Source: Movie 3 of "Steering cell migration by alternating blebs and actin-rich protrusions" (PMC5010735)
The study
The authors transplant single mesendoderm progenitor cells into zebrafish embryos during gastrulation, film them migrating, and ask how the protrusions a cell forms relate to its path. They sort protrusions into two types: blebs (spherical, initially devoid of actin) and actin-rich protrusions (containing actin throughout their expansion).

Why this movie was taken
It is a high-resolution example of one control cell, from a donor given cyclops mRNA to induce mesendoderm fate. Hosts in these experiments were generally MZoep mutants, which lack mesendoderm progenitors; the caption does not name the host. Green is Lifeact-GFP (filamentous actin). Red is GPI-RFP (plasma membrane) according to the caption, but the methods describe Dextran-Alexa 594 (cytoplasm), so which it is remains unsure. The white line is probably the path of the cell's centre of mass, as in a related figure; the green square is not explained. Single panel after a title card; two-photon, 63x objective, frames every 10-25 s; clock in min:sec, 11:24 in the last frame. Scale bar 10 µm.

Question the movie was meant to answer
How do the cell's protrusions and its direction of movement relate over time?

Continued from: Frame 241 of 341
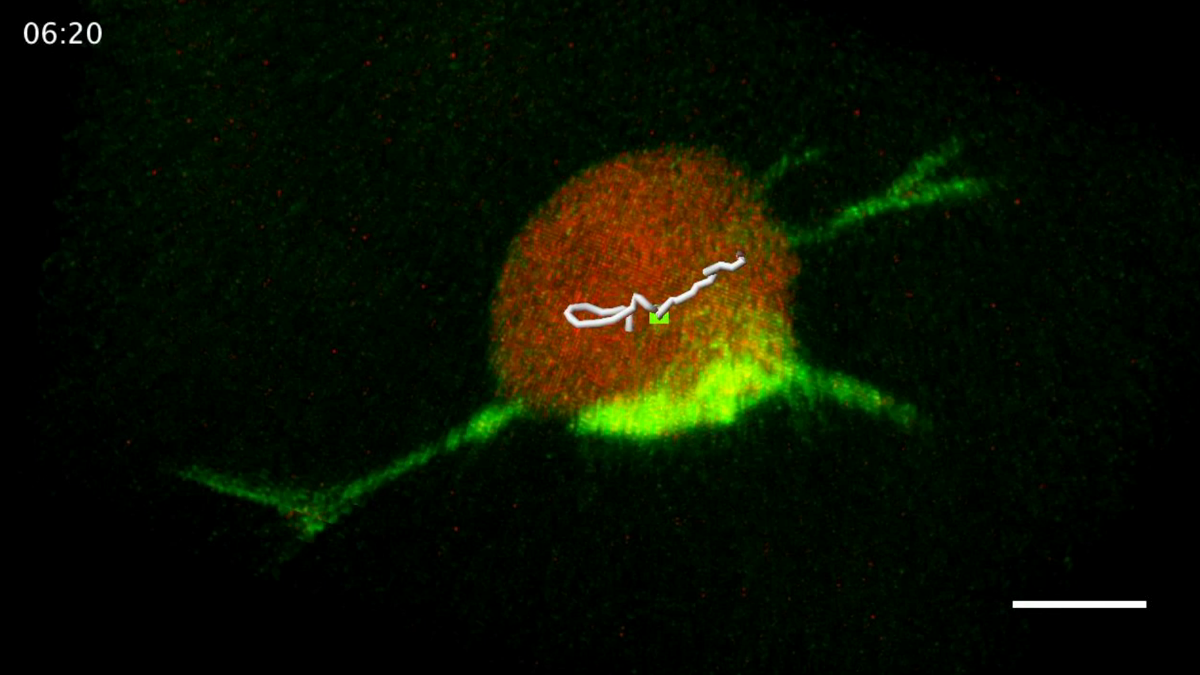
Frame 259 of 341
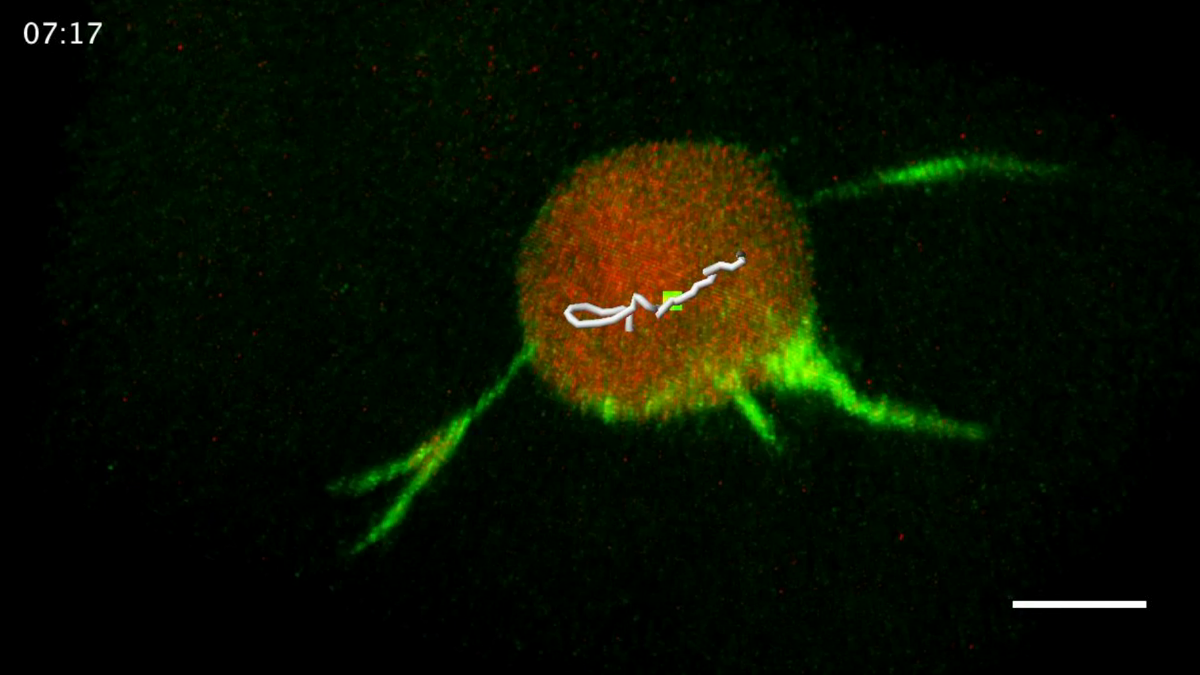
The progenitor ends its stall as the dense flank actin disperses and its rear arm gives way. The arm's tips have drawn in by about 11 µm at most, mainly before 06:58, and its fork slides toward the body, while the stalk thins at its base. Its distal attachment, if there was one, has therefore largely failed.

Along the flank, the broad Lifeact band fades and the edge pulls back about 1 µm. Actin remains concentrated at the base of the cone, which lengthens by about 5 µm, and a new filament-filled spike emerges beside it. Filaments may be disassembling or being redistributed; the frames cannot distinguish these.

The centre hardly moves until 06:58, then shifts about 1.5 µm forward and away from the flank, though flank retraction could contribute. It heads closer to the long finger, which resolves its fork and extends about 6 µm despite a faint, thin base. The cone has more actin but does not capture the heading, so traction or rear release may matter as much as actin density.

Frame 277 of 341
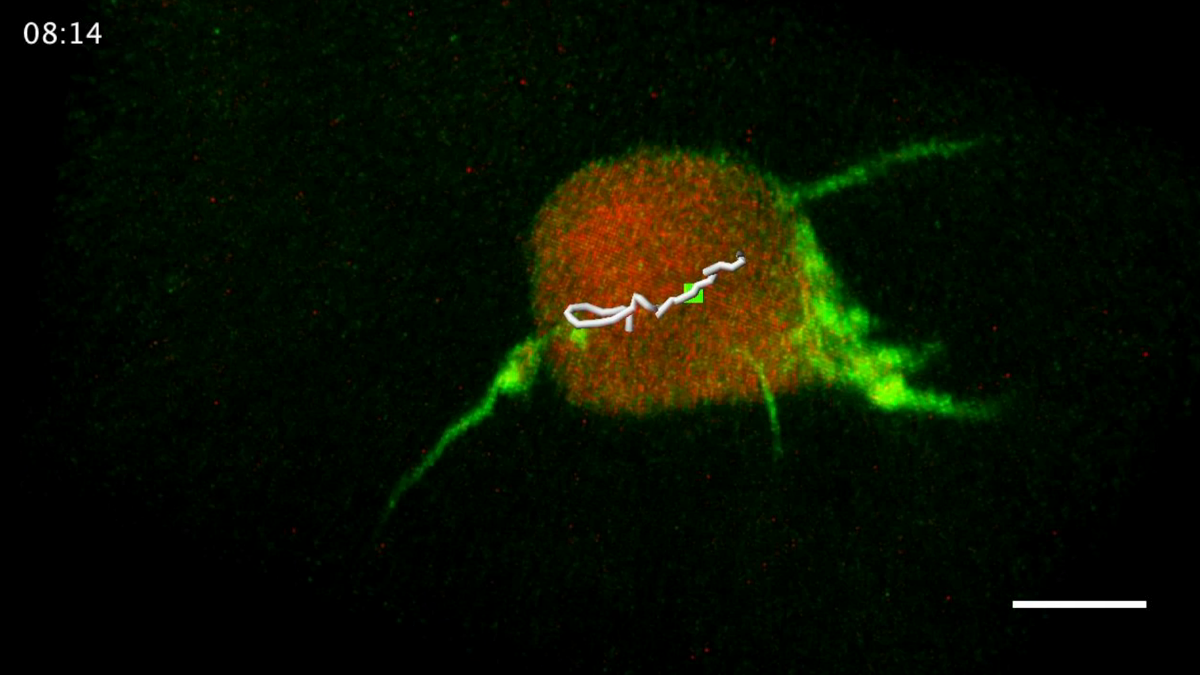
The progenitor is reorganising its divided front into one broad actin domain as its body resumes moving. From 07:36, Lifeact-GFP spreads along the leading edge from the cone's base to the long finger's base, and by 08:14 it forms a ragged, filament-filled sheet between them, up to several micrometres deep. Again no bleb-like bulge appears, so branched polymerisation probably widens this front.

The long finger draws its tip back about 6 µm, dims and straightens. It may be pulling under tension or simply withdrawing, but its continued extension is not needed for advance. The centre gains about 1.7 µm, half of it after 07:55, heading between the finger and the cone, so the heading could reflect combined traction along this wider edge.

Behind, the old arm merges into one process, and a thickening containing the second label slides about 8 µm bodyward, probably returning contents. Its tip retracts only 2-3 µm, so some attachment may remain. The rear edge advances only after 07:55, following the front's expansion.

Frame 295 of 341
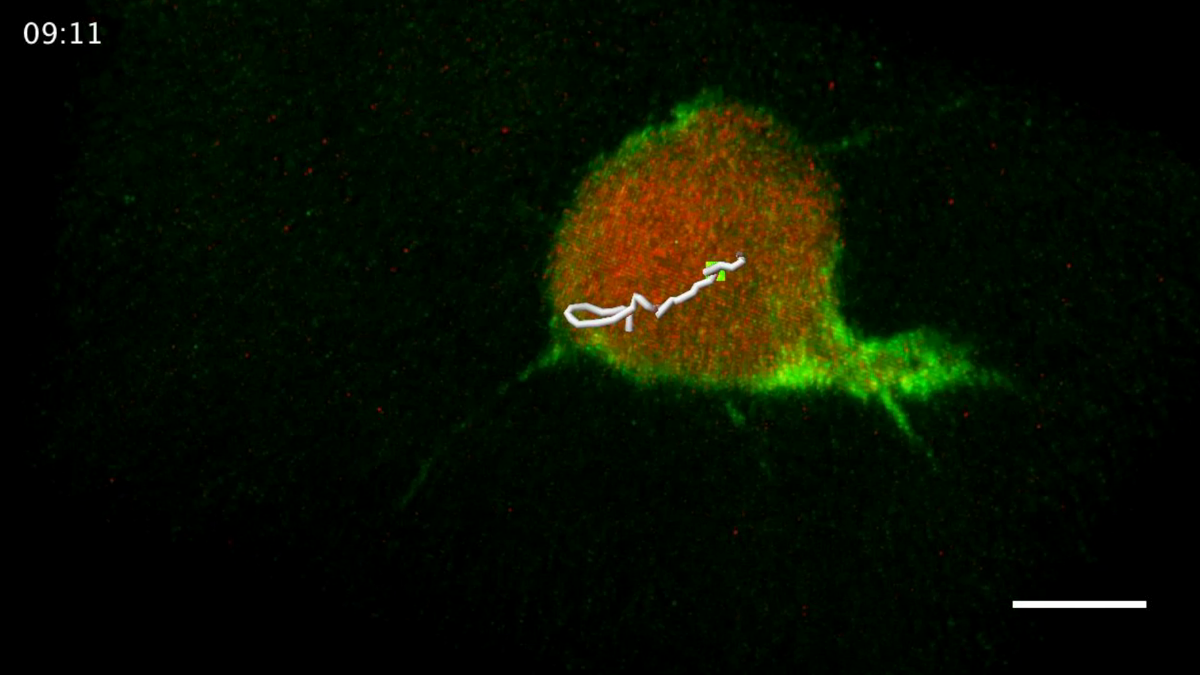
The progenitor keeps moving while it gathers its broad front into one arm, and its heading now departs from its densest actin. The sheet between the finger and the cone withdraws toward the cone from 08:33. By 09:11 a thick, Lifeact-filled arm has formed there, with some second label at its base and a new side spike about 6 µm long. The long finger nearly vanishes. The sheet was therefore transient, which weakens my idea of combined traction along it.

The main shape change lies elsewhere: the body pushes its far side, away from the arm, outward by about 3.5 µm, while the flank opposite follows by nearly 2 µm and the rear edge by about 1 µm. The centre advances steadily, about 2.3 µm, at a wide angle to the arm and partly toward this far side. Much of the expanding edge, including the part beside the fading finger, is blunt and actin-poor, but no discrete bleb forms. A ragged actin band appears on the far side at 08:52 and grows there. Because that edge is advancing, a new front or an outward push by cell contents fits better than contracting cortex; pressure and myosin are unlabelled.

The arm's tip barely advances, so it may be anchored without pulling the body along its own axis. Behind, the old arm's thickening disappears into the body and its stalk dims, though its tip shifts only about 2-3 µm.

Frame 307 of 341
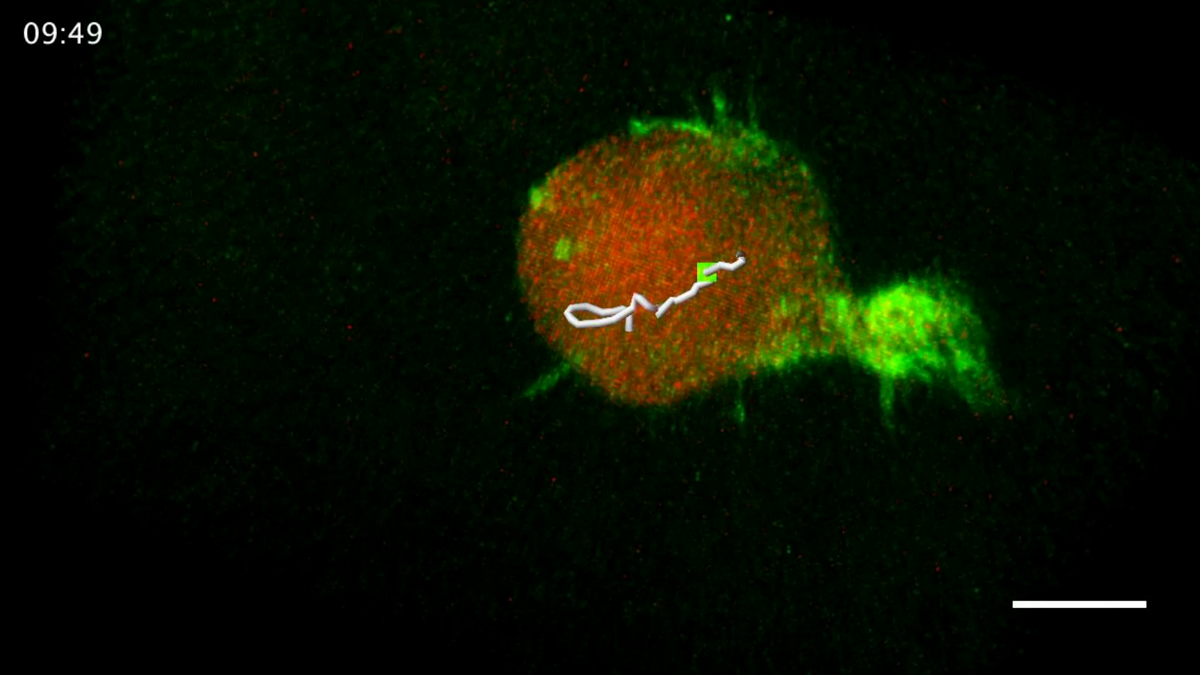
The progenitor pauses and slips slightly backward while its actin concentrates in the side arm. The arm widens into a broad, Lifeact-dense head on a narrower neck as actin at its base thins, and the second label in it roughly doubles, so cell contents are entering it. It was filled with filaments before it swelled, so its rounded shape does not make it a bleb. Its tip advances little, again suggesting that dense actin alone does not pull the body.

The old arm shortens by about 12 µm to a stub, mostly before 09:30. Yet the rear edge swells about 2.5 µm outward, smooth and mostly actin-poor apart from a few foci, and the centre slips back about 0.7 µm. Loss of most of the tether therefore did not free the body to advance, weakening my idea that it was the main restraint. The rear swelling is too broad to be a typical bleb. Contents moving into both the arm and the rear would fit contraction elsewhere in the body, but the change could also be the body slipping back and reshaping; pressure and myosin are unlabelled.

On the far side, the actin band grows spikes of 2-3 µm while its edge retreats by 1.5-2 µm, so it could be contracting cortex or a front that failed to hold.

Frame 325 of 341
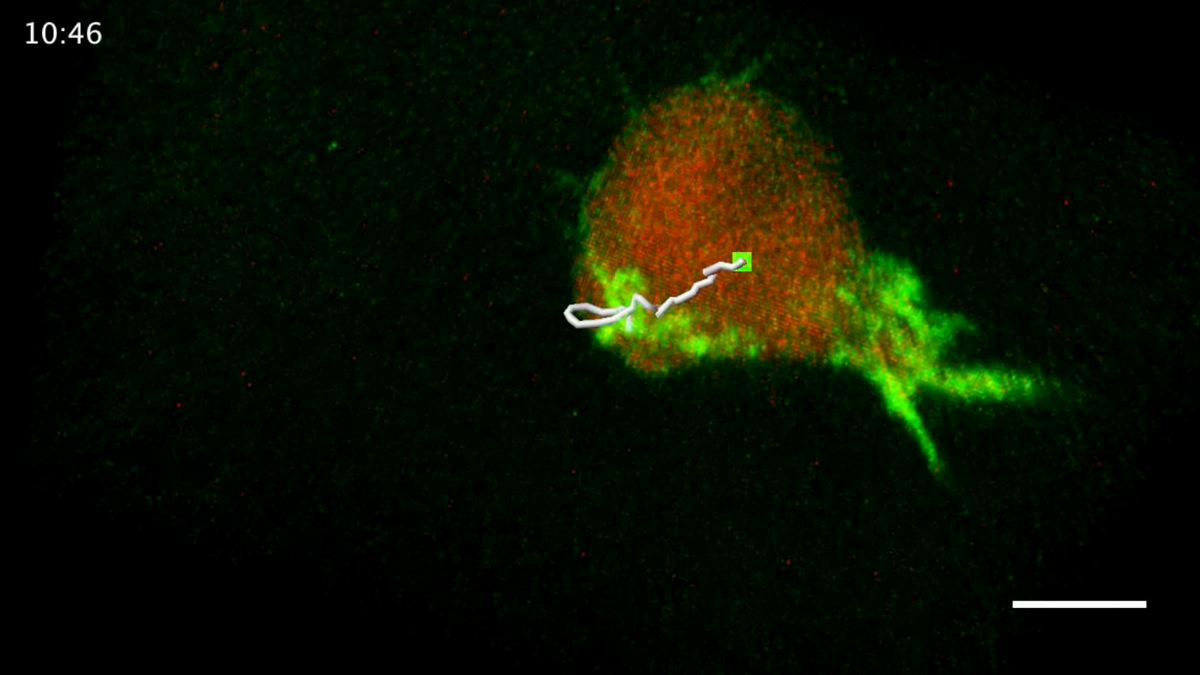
The progenitor resumes its advance while its rear collapses and its front arm splits. The centre moves about 2.7 µm at a steady pace and the rear edge advances about 4 µm, reversing the earlier swelling. More than half of the rear's advance is over by 10:08, while the stub of the old arm is still plain; the stub fades at 10:27 and is gone by 10:46. Its final release therefore did not start this advance.

Actin brightens along the rear cortex at 10:08-10:27, but the dense band around the old arm's former base and along the adjacent flank appears only by 10:46, when most of the retraction is complete. Contractile cortex may sustain the retraction, but this band cannot have started it, and crowding of filaments as the edge shrinks is also possible. A rounded, actin-poor knob about 5 µm wide remains outside the band. It looks bleb-like, yet its outer edge is drawing in, so it was probably left behind rather than inflated.

The adjacent flank retreats about 2.5 µm while the far-side edge bulges about 3 µm, its actin and spikes fading by 10:46. This argues against a new actin-driven front; displaced contents could explain it.

The dense arm head opens into two Lifeact-filled prongs, each reaching roughly 4-6 µm further. The heading lies between arm and bulge, so traction and rear squeezing may both contribute.

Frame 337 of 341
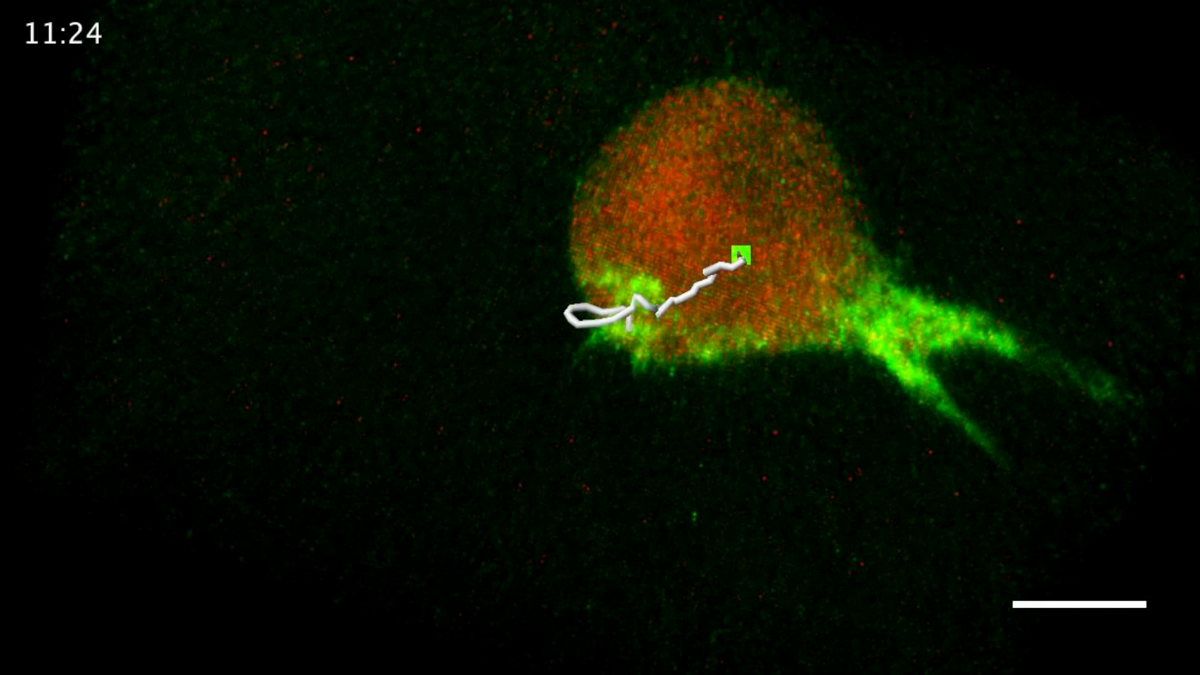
The progenitor streamlines its actin-rich arm, but its body stalls again as the track ends. The two prongs lengthen by about 4-5 µm, mostly before 11:05, and swing into closer line with the arm. The bulky shoulder of the arm head becomes a short third finger, then merges into the arm by 11:24. Filaments fill all of these, while the body tapers into the arm's base, so actin is probably being reorganised along an axis of tension.

The centre shifts only about 0.5 µm, sideways to the arm, and then holds. The rear keeps a dense actin patch with a few short spikes, yet its edge does not advance, so this actin is not a reliable sign of effective contraction. Spikes fade elsewhere around the body, concentrating protrusion in the arm.

Across the movie, new actin-rich protrusion clearly preceded the main reversal, but later protrusions did not by themselves set the heading. Whether this arm would redirect the cell remains unseen.

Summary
Zebrafish mesendoderm progenitors move by extending a front, gaining traction and retracting the rear. This one used actin-rich protrusions throughout: Lifeact-GFP filled each as it grew, consistent with polymerisation. I saw no inflating bleb, although such blebs are plain with the same labels in the study's ezrin-depleted cell. It began polarised. By 00:57 it had consolidated one arm, and its body followed until about 02:13. Meanwhile actin foci appeared at the opposite end (01:35), became a cortical band (02:13) and grew outward by 02:51-03:10. The body stalled at 02:32, then reversed clearly by 04:07, trailing the old arm as a tether with a pocket of cytoplasm at its fork. The new front split into diverging protrusions (05:23), and the body stalled until about 06:58. It then advanced as the front formed a transient sheet (08:14) and gathered into one side arm, while the body's far side pushed outward (09:11). After a slip back at 09:49, the cell advanced again as its rear retracted, most of it before the tether's stub was gone (10:46), and stalled by 11:24. Adhesion, Rac and myosin, which probably coordinate this, were unlabelled.

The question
The movie answers partly. For the one large turn the order is clear for actin assembly: it built up opposite the existing front while the body still moved the old way (frames 151-163). Outward growth began at about the stall (163-181), and sustained reversal followed (199). A new actin-rich front therefore preceded sustained reorientation, supporting the title card, though its outgrowth did not clearly precede the stall itself. Later the link loosened: protrusions grew during a stall (223-241), and the path diverged from the densest arm (277-337), partly toward a blunt, largely actin-poor far side. Protrusion placement can thus precede a new heading without fixing it. One unperturbed cell cannot prove causation, and frames 19 seconds apart could miss brief blebs, whose role remains untested here; in related work, weakening membrane-to-cortex attachment increased blebbing and reduced directionality (PMC2994655).

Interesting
1. The old arm outlived its role as front. One branch lengthened 7-8 µm while the body left (03:10-04:07), and a stub lasted until after 10:27. It may be an adhesive tether that slows turning, yet losing most of it by 09:30 was followed by a slip back, and the next advance began before the stub had gone. Persistence is clear, attachment uncertain. Laser-cutting the stalk should make it recoil and the body advance if it holds the cell; imaging E-cadherin would show contacts.

2. The densest actin did not set the late heading (08:33-09:49). Much of the arm's actin may bear load or lack traction, even as cell contents enter it. I am fairly sure of the mismatch, though a flat view may hide depth. Volumetric tracking with a tension sensor, or local Rac photoactivation at one protrusion, would test which ones pull.

3. The rear swelled, smooth and mostly actin-poor, around 09:49, then retracted by 10:46, leaving a small bleb-like knob outside a dense actin band. Weak cortex may have yielded to pressure before being rebuilt. The sequence is visible, the mechanism speculative: the dense band appeared only after most of the retraction, so it did not start it, and the swelling could be reshaping of the whole body. Imaging myosin and membrane together, with acute myosin inhibition, would test it.

